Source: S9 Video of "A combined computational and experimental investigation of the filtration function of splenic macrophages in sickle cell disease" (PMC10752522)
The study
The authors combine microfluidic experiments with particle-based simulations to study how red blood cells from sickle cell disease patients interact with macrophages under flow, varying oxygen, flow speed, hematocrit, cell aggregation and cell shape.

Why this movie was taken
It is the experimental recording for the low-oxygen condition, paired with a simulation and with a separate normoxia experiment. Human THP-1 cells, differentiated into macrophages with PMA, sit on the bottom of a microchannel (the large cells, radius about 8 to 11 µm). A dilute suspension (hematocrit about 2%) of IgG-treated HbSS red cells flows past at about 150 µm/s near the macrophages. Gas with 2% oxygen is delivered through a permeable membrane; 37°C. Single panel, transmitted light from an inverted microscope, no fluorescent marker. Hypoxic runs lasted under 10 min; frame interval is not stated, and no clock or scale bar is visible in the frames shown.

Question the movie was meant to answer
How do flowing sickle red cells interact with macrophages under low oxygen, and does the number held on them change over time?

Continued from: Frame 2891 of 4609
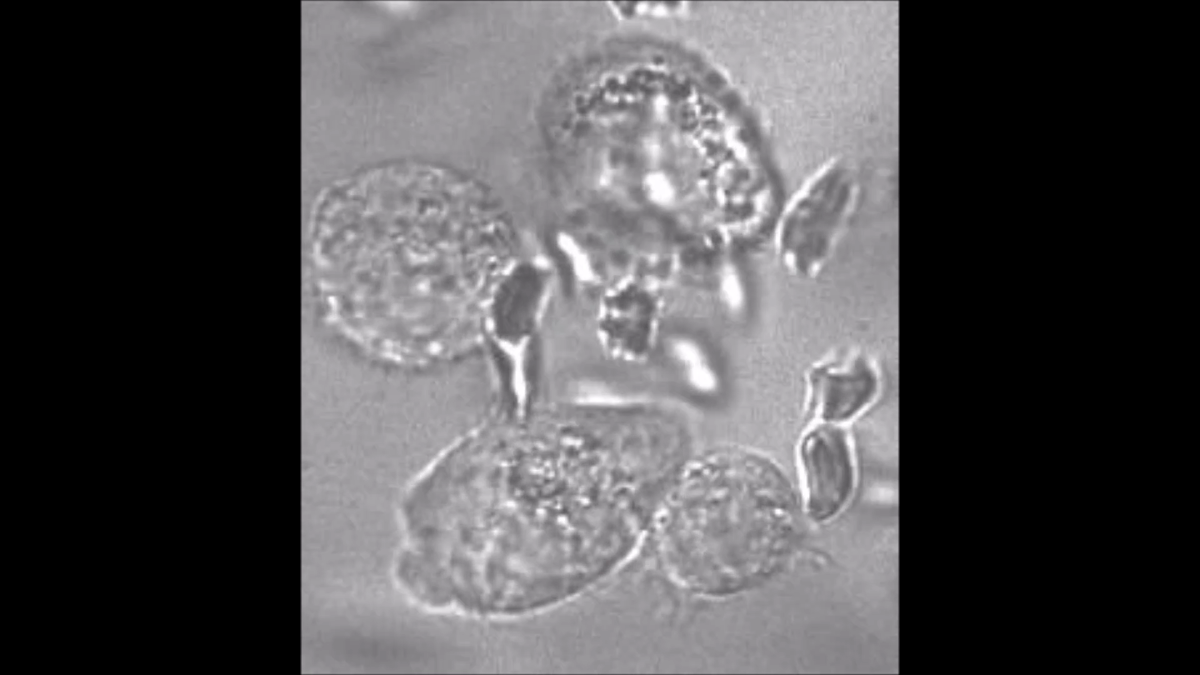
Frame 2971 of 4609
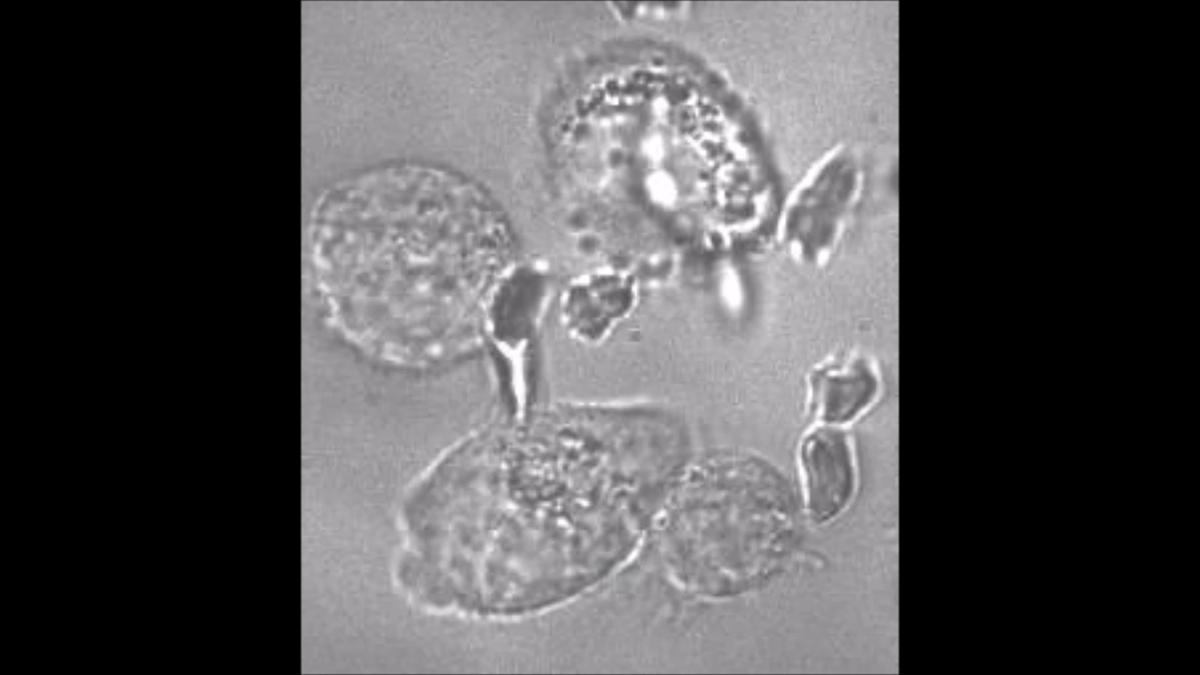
The spread macrophage still does not stop the spiky red cell creeping beneath its margin. The red cell's upper corner stays near the macrophage's marginal vesicles while its body swings downstream toward the bridging cell, but the whole cell keeps drifting, slowing gradually without a sudden arrest. Pivoting around one corner could mean a small, slipping patch of IgG–Fcγ receptor bonds; friction on the floor or sheltered flow behind the rod would look similar, so it is not yet a held cell.

The elongated cell remains a candidate sixth, but it creeps along the macrophage's edge at roughly 2 µm per 100 frames and tilts, so its contact slides under drag. By contrast, one blurred passer rounds the round macrophage, seems to slow at its upper edge between frames 2918 and 2931, then moves on and is gone by about 2961. Any bonds there were too few or too brief to hold it. The original five, including the rod, stay attached, and no engulfment is visible.

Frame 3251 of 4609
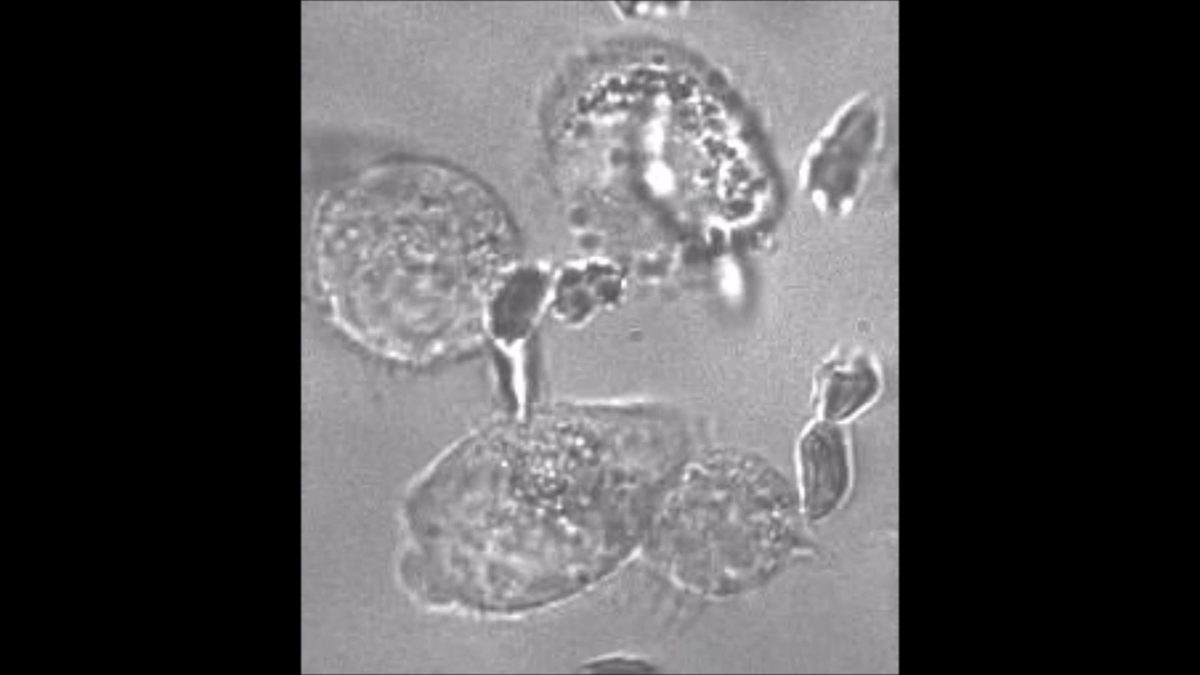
The spread macrophage loses contact with the elongated red cell, which was sliding along its edge rather than firmly held. The cell still touches the margin at frame 3064, and a narrow gap opens by 3111, but its slow creep does not change as contact ends, so no strong bond can have been holding it. A passing red cell brushes its lower end between about 3065 and 3073 without visibly jolting it, moving more than ten times faster. The elongated cell therefore probably drags on the floor, turned by flow diverted around the macrophage; a tether too thin to see is not excluded.

The spiky cell drifts from the marginal vesicles until it rests against the bridging cell, and stops there from about frame 3025. It is probably wedged, or adhering to another red cell. It is retained, but not clearly by a macrophage.

The passer that brushed the elongated cell then slides across the rod and on into the gap by 3121, and others near the round macrophage also do not stay. The original five, including the rod, remain attached.

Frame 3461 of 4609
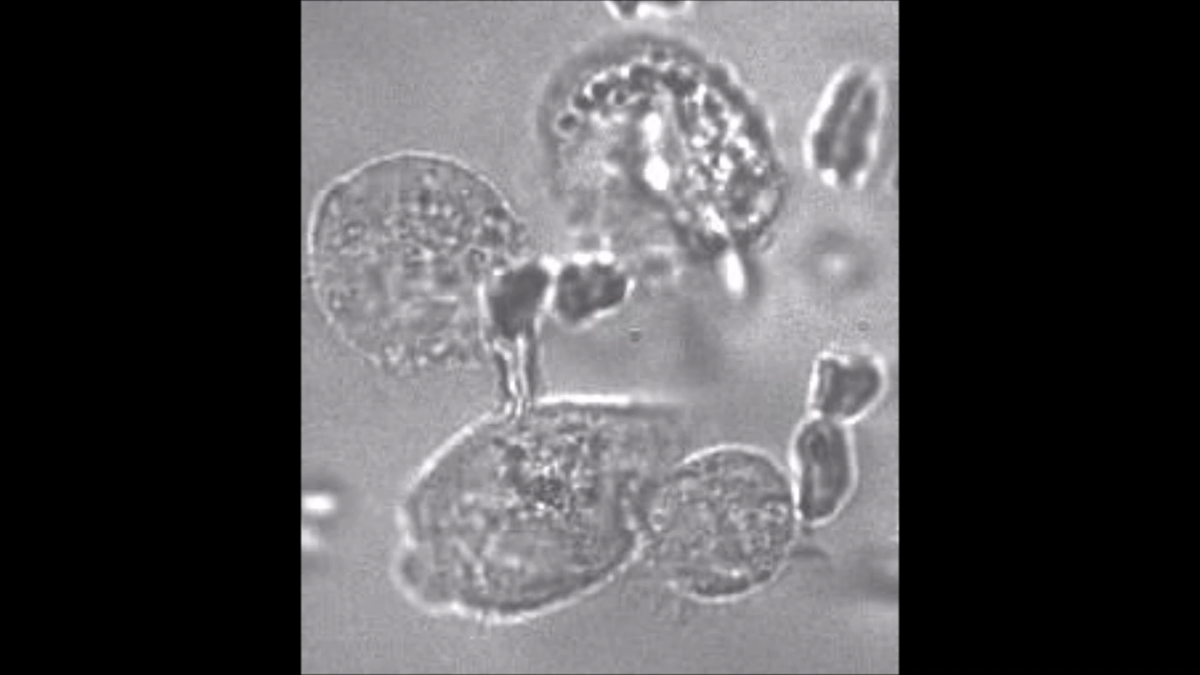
The macrophages are in another holding phase: the five firmly held red cells, including the rod and the angular pair, all stay attached, and no capture is added. Several blurred red cells pass without staying, while those near the spread and large oval macrophages at frame 3461 are too new to judge.

The elongated cell keeps creeping alongside the spread macrophage, turning more upright, and does not regain contact. Its slow movement, compared with passers that appear only once, fits a cell rubbing along the floor or making weak bonds there, although a thin tether is not excluded. The spiky cell stays against the bridging cell, so that lodging is stable.

Focus drifts during this interval, so the smoother spiky cell, thicker pair and larger-looking vesicles should not be read as sickling, unsickling or vesicle growth. The rod sharpens by 3461, supporting a position above the floor, and a bright streak now continues from its base across the macrophage's margin. Its exposed part is about half as long as at frame 1501, although it hardly shortens within this interval. Its base may overlie or have entered the macrophage, or the rod may have tilted, so engulfment remains unproven.

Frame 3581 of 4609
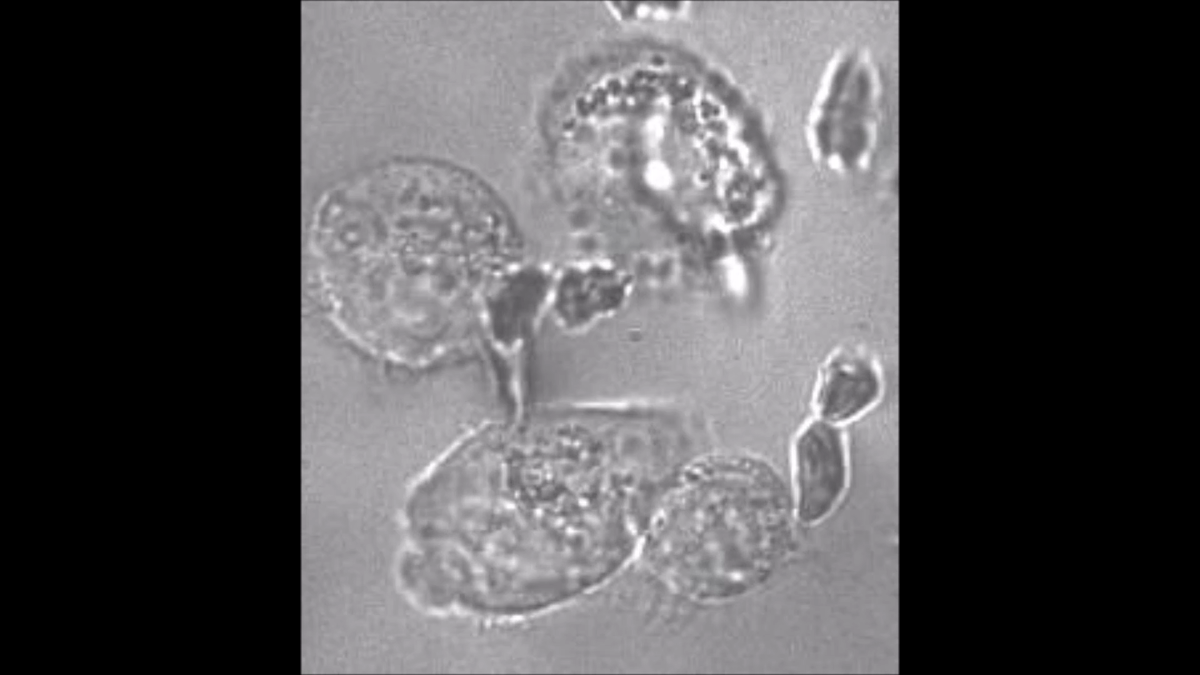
The macrophages keep holding what they have and take nothing new. The red cells that were too new to judge at frame 3461 are gone; blurred ones overlie the large oval and spread macrophages at frame 3481 and have cleared by 3501, so they probably passed above without bonding. The bridging cell, its oval neighbour, the rod and the angular pair stay attached, and the spiky cell remains lodged against the bridging cell. The elongated cell creeps slightly farther along beside the spread macrophage without rejoining it.

Focus jumps between frames 3541 and 3561, so the narrower bridge, rougher spiky cell and finer vesicles are not new sickling or remodelling. The sharper view does show the pair's lower cell tapering to a small contact at the small macrophage's edge, consistent with the pivoting adhesive patch proposed earlier.

Before that jump, from about 3481 to 3541, the rod is at its narrowest and sharpest, and a second bright streak lies just inside the macrophage's margin, roughly in line with it. Together they span about the length the rod had when first fixed, so part of the rod may now lie in, under or over the macrophage. After refocusing, the streak shrinks to a bright patch at the same place. It could still be a macrophage granule, so uptake remains unproven.

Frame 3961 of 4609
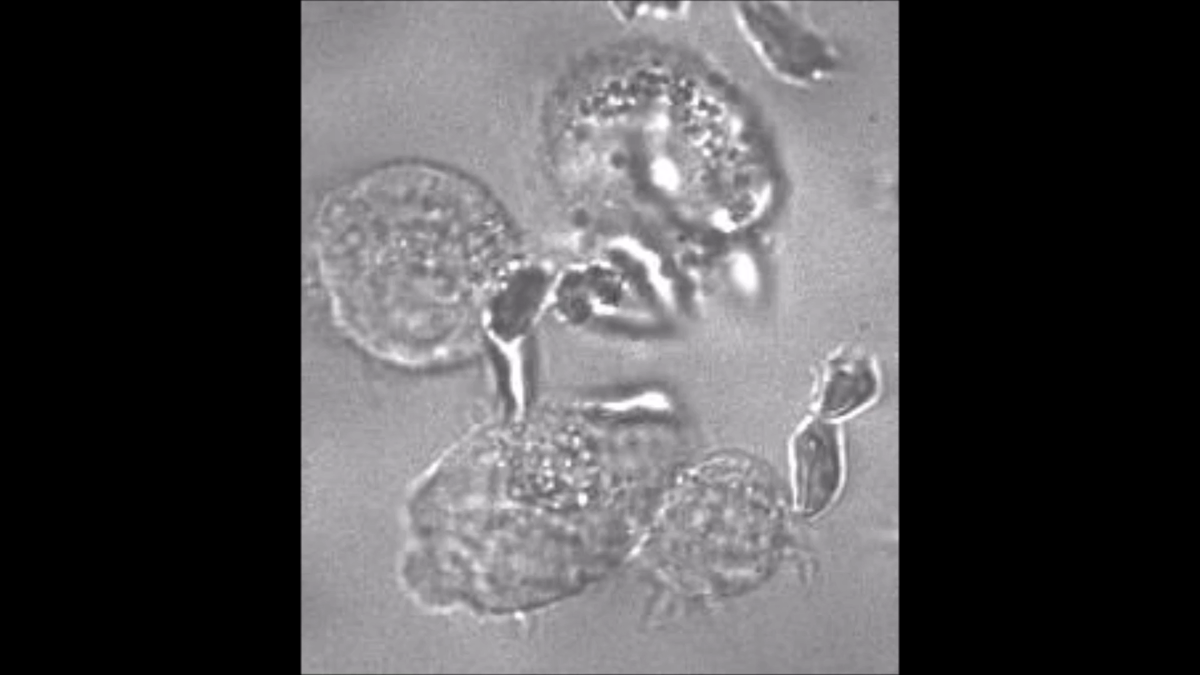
The macrophages keep all five firmly held red cells, including the rod, while slow newcomers glide among them. One rod-like red cell crosses the angular pair between about frames 3849 and 3881, lies between it and the large oval macrophage at 3898, and has slid to that macrophage's upper margin by 3961. A curved one, entering at about 3889, passes the rod's tip and now overlaps the spiky cell below the spread macrophage. Both are still moving, and their blur places them above the focal plane, so their contacts are candidates, not captures. Another red cell overlies the spread macrophage's margin at 3834 but is gone by 3898.

The elongated cell tilts and creeps around the spread macrophage's outer side, never rejoining it. Its curving path favours diverted flow plus floor friction over a fixed tether.

The small macrophage's edge draws slightly inward as fine fibres beside the pair become clearer. These are probably retraction fibres left by contraction, though new filopodia are possible. The pair shifts slightly with that edge and stays bound. Engulfment is still not visible.

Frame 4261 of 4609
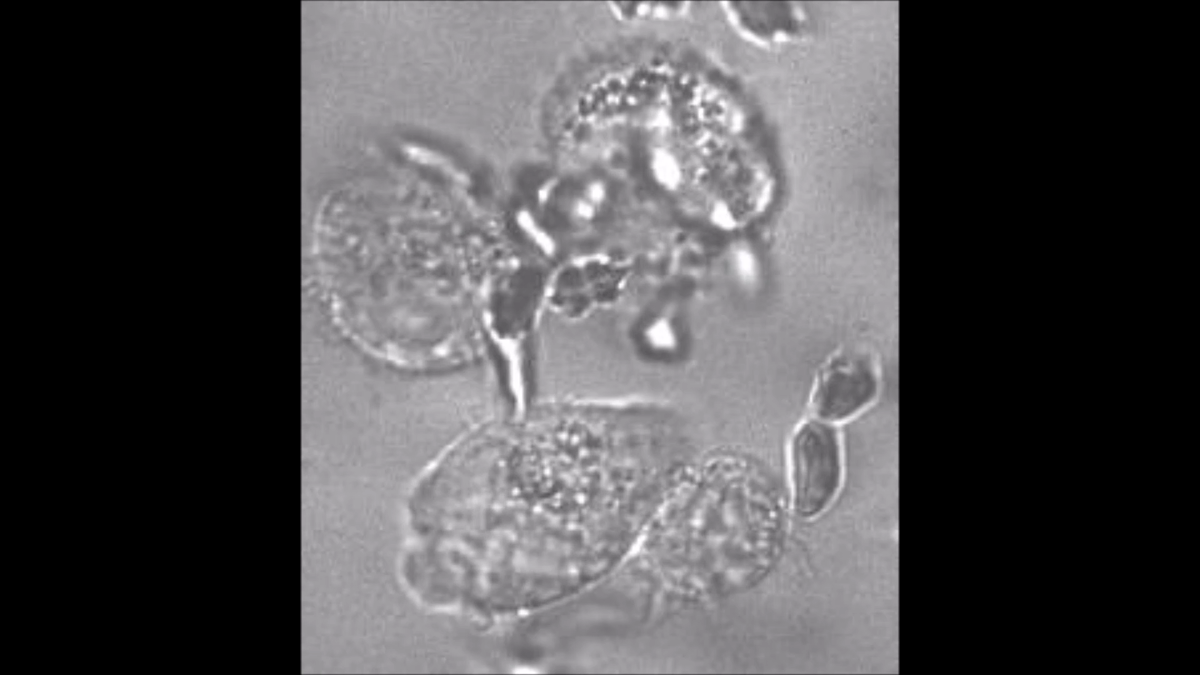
The round macrophage probably gains a sixth held red cell. The curved newcomer seen over the spiky cell at frame 3961 moves up through the gap beside this macrophage with a second, darker body close to it, probably another cell. From about frame 4017 the two part: the curved cell is carried off and leaves the view by about 4057, while the other comes to rest along the round macrophage's upper edge by 4033. It stays there through 4261 with only small shifts. Several IgG–Fcγ receptor bonds along its side could resist drag, and its blur suggests attachment above the floor, on the macrophage's raised flank. Loose lodging remains possible.

The large oval macrophage fails to keep its candidate, which slides past the foot of the bridging cell between frames 3985 and 4009 and leaves. A new group of cells, some brushing the rod on the way, overlaps the spiky cell at 4211, and by 4261 some lie between the round and spread macrophages; these are too new to judge.

The original five stay attached, even as passers cross the angular pair. The elongated cell creeps until most of it is out of view, but its visible end stops moving from about 4130. It has probably stuck to the floor or to something beyond the view. Engulfment is still not visible.

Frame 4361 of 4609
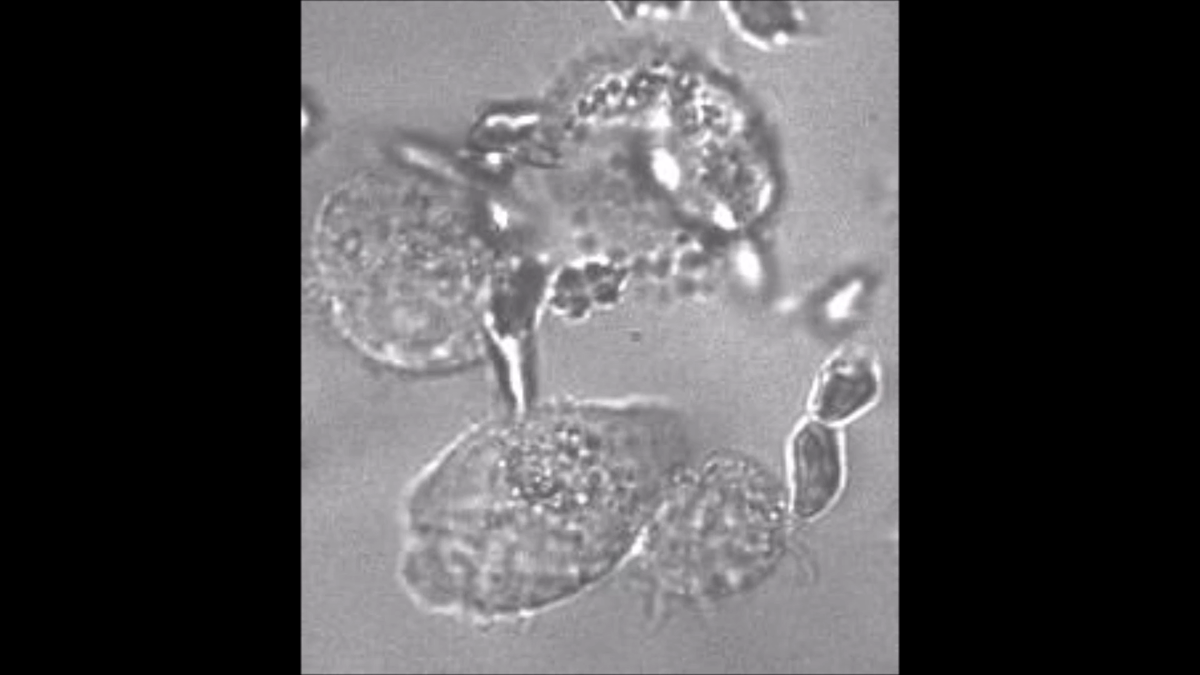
The narrow gap between the round and spread macrophages now acts as a trap, where red cells slow and accumulate. Most of the new group that was too new to judge at frame 4261 squeezes into it. One blurred red cell slips out past the spread macrophage at frame 4294 and is leaving the view by 4361, but an elongated, ragged one stops across the gap's outlet from about 4328. The cell that had trailed below the spread macrophage crosses the spiky cell, slides past the bridging cell's top and nearly stops in the gap by 4344.

Each lodged cell probably narrows the path for the next, while contact with two macrophages and with other red cells adds adhesion. Stiff HbS polymer would make squeezing through harder. Wedging and IgG–Fcγ receptor bonding cannot be separated here, so these are at least two candidates, not proven captures.

The probable sixth cell stays along the round macrophage, strengthening that reading, and the original five hold. A passer near the rod at 4361 is undecided. No engulfment is visible.

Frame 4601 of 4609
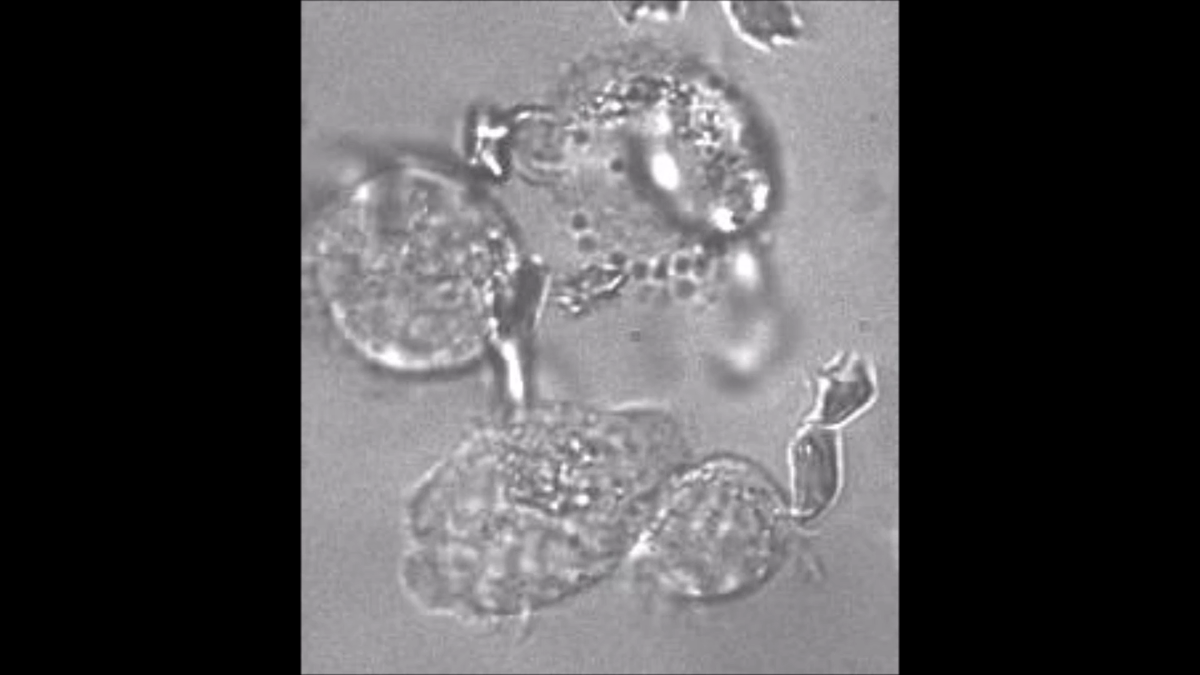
The gap between the round and spread macrophages keeps only what lodged at its outlet, so calling it a place where red cells accumulate overstated its hold. The cell deeper in the gap is carried over the round macrophage from frame 4377 and leaves by about 4425. The passer near the rod at 4361 takes the same route more slowly: it slips under the rod's tip, crosses the spiky cell at about 4433, threads the gap by 4481, brushes the outlet cell at about 4505, and is released by 4521. Touching four surfaces in turn did not hold it.

At the outlet, the ragged cell's stretched outline gives way to a compact, upright bright body by 4441, which then stays. Drag may have pivoted it onto a wider contact, or a small body already beside it may be a second cell; either way it is a likely seventh held cell, although wedging remains possible. Faint curved outlines are left between it and the spread macrophage's margin. They could be membrane folds or part of the red cell thinned or tilted out of focus, and they do not show uptake.

The probable sixth cell stays along the round macrophage, and the original five remain held. The pair's sharper corners and the flatter spiky cell follow refocusing, so they are not new sickling.

Over the movie, retention rises slowly and selectively: a few contacts last, while most fail. Engulfment was never shown.

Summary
Macrophages clear abnormal red cells by gripping them through surface bonds that must withstand flow. IgG binding to Fcγ receptors is the likely bond here, and stiff deoxygenated HbS probably sets how much membrane can touch. At frame 1, three cells are already held: a narrow cell bridging the round and large oval macrophages, and an angular pair on the small macrophage. The pair's upper cell is held only through its partner. The spread macrophage captures a cell by one end at about frame 705. A second joins it at about 937, and one of the two is lost by 1129, leaving a fixed rod. A single red cell then touches the angular pair, slides along the large oval macrophage, and lodges beside the round macrophage by about 2017. These five stay held to the end, though their contacts pivot under drag. Many passers do not stay, and an elongated cell slides along the spread macrophage's margin and past it without being stopped there. Two later contacts probably last: one along the round macrophage from about 4033, and one in the gap beside it from about 4328. Engulfment is never demonstrated.

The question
The movie answers partly. Under low oxygen, red cells pass freely, touch and leave, creep along the floor, or become anchored. The number held does change, rising from three (frame 1) to four (705), perhaps briefly five (953–1113), four again, five (2017) and probably seven (4601). The spiky cell, lodged against the bridging cell from about 3025, is retained but not clearly by a macrophage, and a further immobile cell above the spread macrophage is mostly out of view and not counted. Retention is therefore the balance of capture and release. With four macrophages, no visible clock and defocused contacts, the movie gives neither a rate nor the bond involved. In the paired normoxia recording the red cells are mostly smooth discs, and the macrophage contacts examined there end in release. That fits stronger adhesion under hypoxia, which was measured in a related THP-1 device (PMC9963977), but one field of each cannot prove it, and not every held cell here is visibly sickled.

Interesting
The rod's bright exposed length halves between frames 1501 and about 3250, mostly before 2831, a trend that short intervals hid. Near frame 3500 a bright streak inside the macrophage's margin lies roughly in line with it, and together they span about its original length. This could be slow, incomplete engulfment; in a related device, sickled deoxygenated cells were internalised in about 5 minutes (PMC9963977). The rod also looks thicker as it shortens, which favours tilting or defocus. Confidence is high for the shortening, low for the cause. Confocal imaging with labelled red cells and F-actin, with and without cytochalasin D, would test it.

Red cells help hold other red cells: the upper angular cell hangs from its partner throughout, the spiky cell rests on the bridging cell, and the oval cell stopped where that cell blocked its path. Captured cells may seed clusters, and crowding around already-held cells was seen in the related device (PMC9963977). Confidence is high for the contacts, low for the mechanism. Varying IgG dose, oxygen and plasma proteins, and comparing non-adhesive obstacles, would separate bonding from wedging.

The small macrophage becomes rounder, loses some early processes and later shows fine fibres at its edge, yet keeps the pair. Contraction may leave established bonds intact. Confidence is moderate for the shape change, low for the cause, which could be hypoxia, shear or the bound cells. Macrophages without red cells at both oxygen levels, with membrane labelling, would tell.

